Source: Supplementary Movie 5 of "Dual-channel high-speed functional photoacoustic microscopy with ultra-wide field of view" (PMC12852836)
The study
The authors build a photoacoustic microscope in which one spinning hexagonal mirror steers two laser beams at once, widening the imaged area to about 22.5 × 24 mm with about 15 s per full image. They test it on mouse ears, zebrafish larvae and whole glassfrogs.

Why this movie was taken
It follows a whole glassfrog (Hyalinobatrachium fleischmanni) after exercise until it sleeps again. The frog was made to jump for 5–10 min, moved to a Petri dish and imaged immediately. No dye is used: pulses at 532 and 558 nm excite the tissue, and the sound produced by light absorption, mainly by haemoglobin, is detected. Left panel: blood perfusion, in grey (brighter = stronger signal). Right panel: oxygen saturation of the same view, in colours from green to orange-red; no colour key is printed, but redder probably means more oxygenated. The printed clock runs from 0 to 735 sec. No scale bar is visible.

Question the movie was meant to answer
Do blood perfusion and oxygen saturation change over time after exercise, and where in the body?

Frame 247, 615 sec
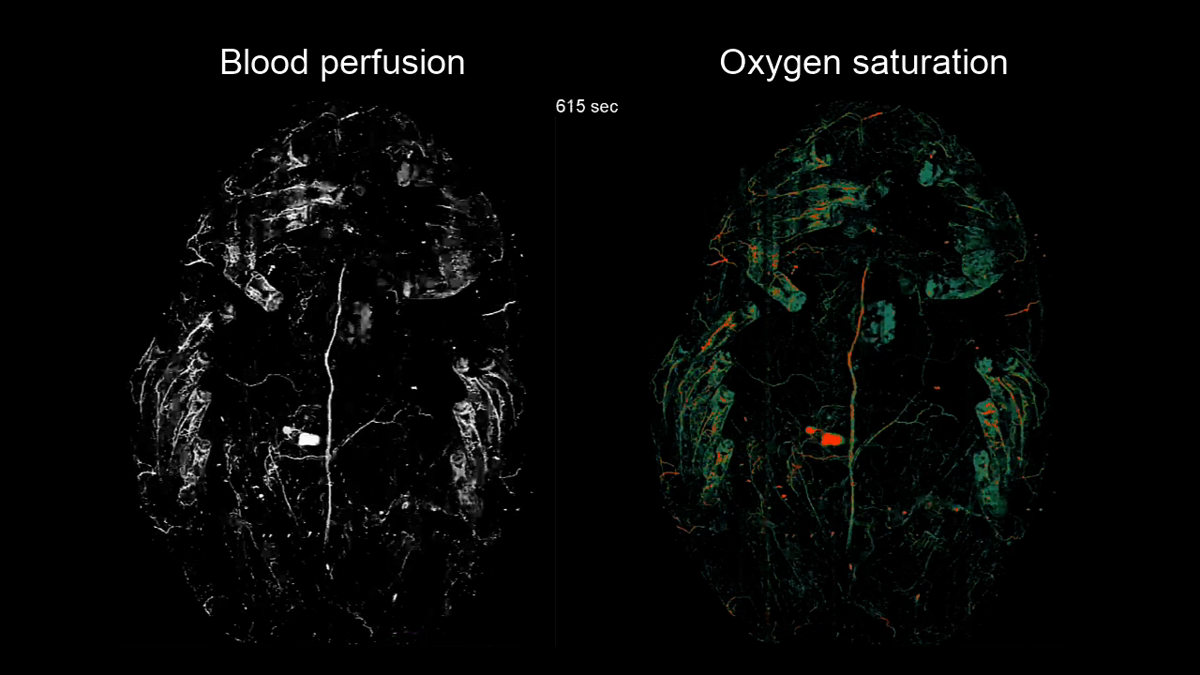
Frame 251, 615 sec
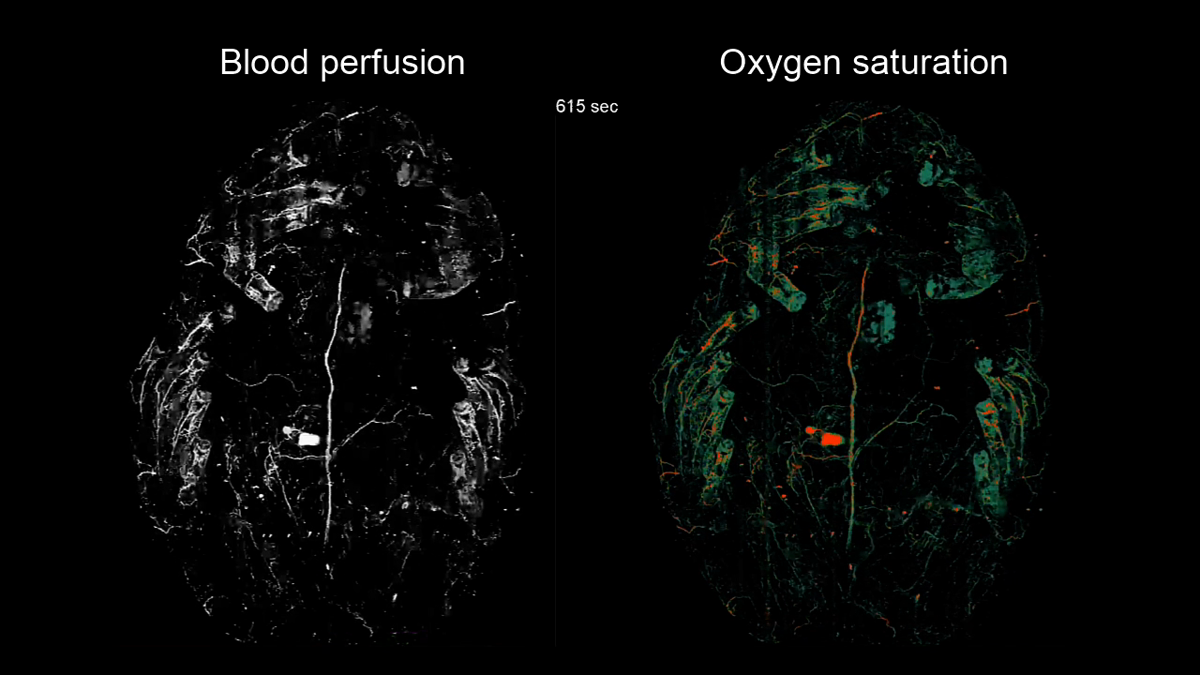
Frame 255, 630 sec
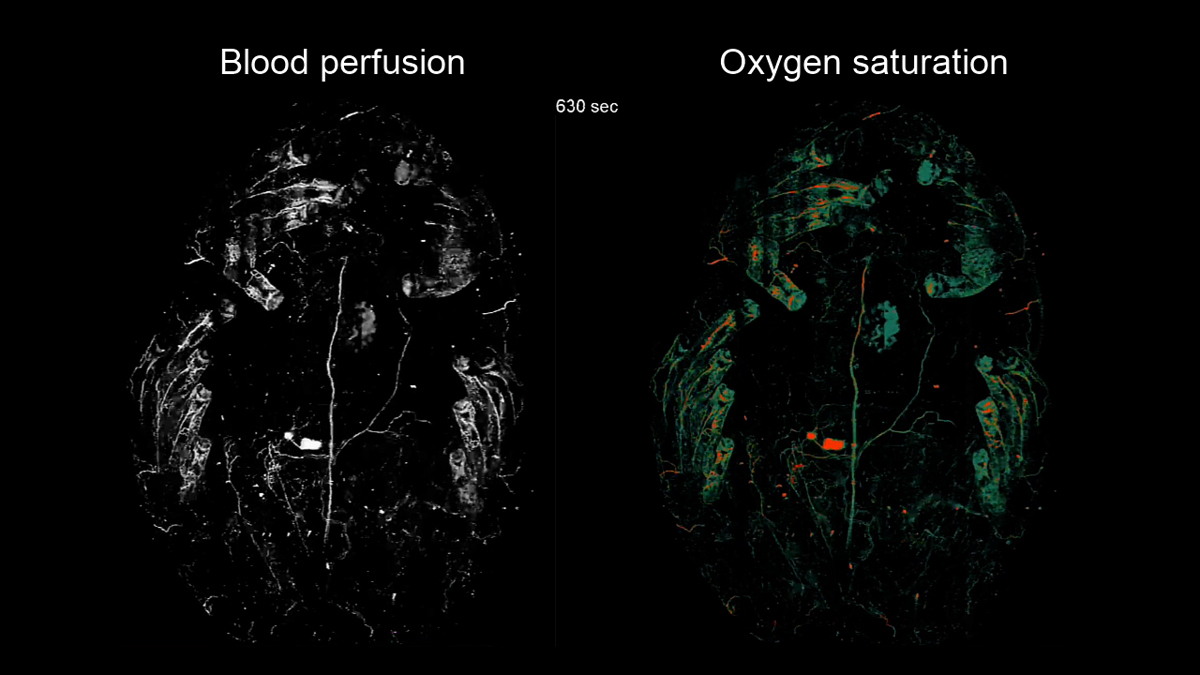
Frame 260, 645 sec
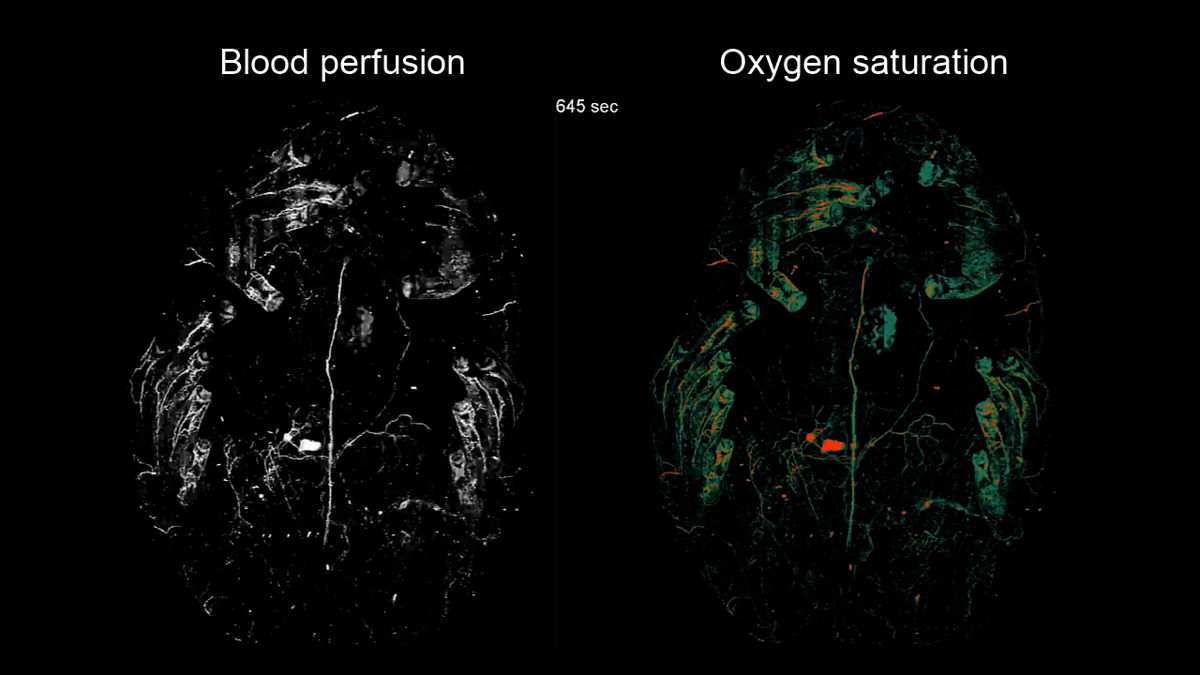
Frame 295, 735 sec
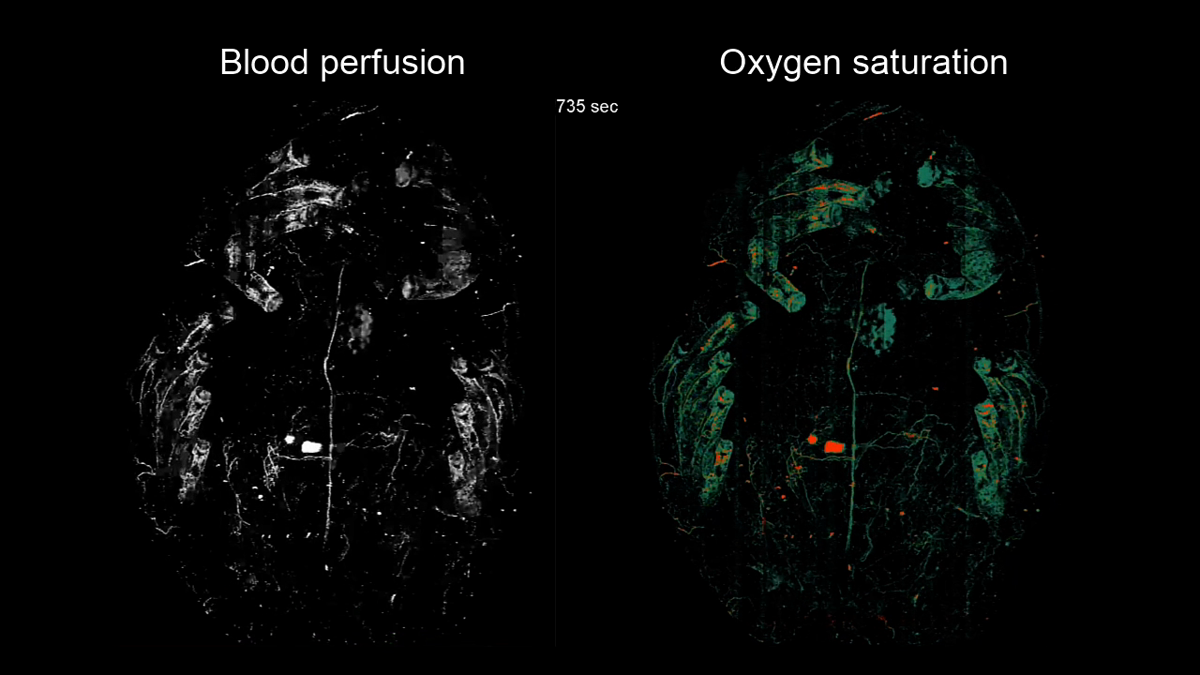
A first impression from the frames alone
The tailward plexus and hindlimbs refill for three scans while the midline vessel and long trunk vessels do not. Seen: at 675-705 sec the plexus and hindlimbs regain many fine vessels, then fade by 720 sec. The long trunk vessels headward of the branch point stay nearly absent and the midline stays thin. Much of the returning plexus reads poorly oxygenated, with a few oxygen-rich spots on the bright-spot side. Three successive scans rule out the usual alternation. Inference: if the midline is the abdominal vein draining this region, refilling without a matching midline rise suggests stagnant filling, venous backflow or drainage by another route, such as the renal portal system. A brief arousal affecting only the hind body is another possibility.

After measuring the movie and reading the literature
Sleeping glassfrog's pelvis and arms briefly refill
In one glassfrog, once, shortly after it had cleared most red blood cells from its vessels for sleep, fine vessels in the pelvic region and a patch on each arm refilled for roughly 30-60 seconds, while the main midline vessel and the long trunk vessels stayed nearly empty.

This is one event in one frog, and its cause is untested: the movie has no flow direction, depth, heart rate or behaviour.

A glassfrog going to sleep clears most red cells from its vessels. Here that fall is steepest between about 570 and 630 s. At 675, 690 and 705 s the fine vessels of the pelvic region return and fade again. The left plexus rises from 4.4 to 15.7 grey levels, half its awake value, then drops to 6.9; the right does so more weakly. Compared with the scans on either side, both steps exceed all 17 equivalent steps in the awake period, and 49 of 108 pelvic tiles rise while none falls. The signal returns on the pre-sleep vessel paths without displacement, and fixed bright dots in the same rows stay steady, which makes movement or refocusing less likely but does not exclude it.

The first reader's contrast largely holds. With local background removed, the midline stays at 230-290, against about 1,200 awake; at the same plexus level during the fade it carried 957. Long trunk vessels are flat.

Two points need correcting. The event is not confined to the hind body: a patch on each arm refills at 690 and 705 s, the toes rise slightly, and the outer thighs hardly respond. And the stage reverses after each image, so the pelvic samples fall at about 663, 687, 693, 717 and 723 s and the arm samples at 702 and 708 s. That gives one pelvic pulse of 30-60 s; the order of arms and pelvis is unresolved.

The refilled pelvis is mostly green-teal, suggesting poorly oxygenated blood, but the left side also gains red pixels. In Movie 6's light-driven awakening the midline rises ahead of the plexus, unlike here. I favour a brief local change in vessel tone with slow filling, with incomplete arousal or a small movement the main alternative. Renal portal rerouting and seat-patch flow are possible but do not explain the arms. Release from the liver is undecided.

The source plots the event as small bumps in Fig. 5d,e, on a clock I infer to be offset by about 345 s, and describes only gradual decline. None of 18 sleeping-baseline pelvic steps in Movie 6 resembles it. I found no matching report, but could not read the authors' earlier liver-storage study.

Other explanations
1. Ordinary awakening cut short: about 0.15. For: several sites, both arms, toes. Against: in Movie 6's light-driven awakening (1 event, another assay) the midline rises ahead of the plexus in the same rows (0.46, 0.52 against 0.13, 0.17 of the awake rise); here it is flat. Liver step -1.8 is in the direction expected of release but inside its null (maximum 3.4), so release is neither shown nor excluded.
2. Focus, breathing, limb pressure or small movement: about 0.15-0.2. For: no depth data; arms and toes would move in a twitch. Against: no shift beyond 0.6 px in the plexus, steady dots, flat midline. Small boxes on the right branch and midline register less well (up to 1.5 px).
3. Scan direction, repeated frames, laser drift: below 0.05. Statistic is direction-balanced; scans are distinct (r 0.89 or less); rest of head unchanged.
4. Venous backflow or renal portal rerouting: about 0.1, untested. Anatomically possible; does not explain the arms.
5. Seat-patch skin perfusion on the dish: about 0.1, untested; blood flow there is discussed as regulated; does not explain the arms.

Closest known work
Nearest: PMC12852836 (opened), the source, with the bump in Fig. 5d,e. New here: where it happens (pelvis, both arms), that midline and long trunk vessels do not follow, and its timing.
PMC13198173 (opened, selected passages): review of vasomotion, local tone oscillations that differ between vascular beds; same general kind, but no frog, amphibian or sleep match in the passages searched.
PMC8831224 (opened): seat-patch water exchange in six anurans; discusses regulated skin blood flow; no imaging of a transient, no sleep.
PMC7898512 (opened): Xenopus bladder casts; hypothesises diversion from abdominal vein to renal portal veins; static.
PMC7383921 (opened): Xenopus renal portal anatomy; static.
The authors' earlier glassfrog liver-storage study (reference 1) was not found in the open set and not read; it may contain similar events.

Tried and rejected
- Hind-midline rise in a simple box: fine vessels inside it; flat after background subtraction.
- Duplicate or spliced scans: none.
- Chance jump: event steps exceed all 16-17 awake steps for plexus and arms; no arm-like tiles at 630 or 660 s.
- Hind-first order in Movie 6's awakening: explained by the reversing stage.
- Liver release as source: step inside its null; undecided.
- 'Hindlimbs refill': not supported for the outer thighs; slight for toes.
- Literature: 10 searches, open papers only; no matching report.

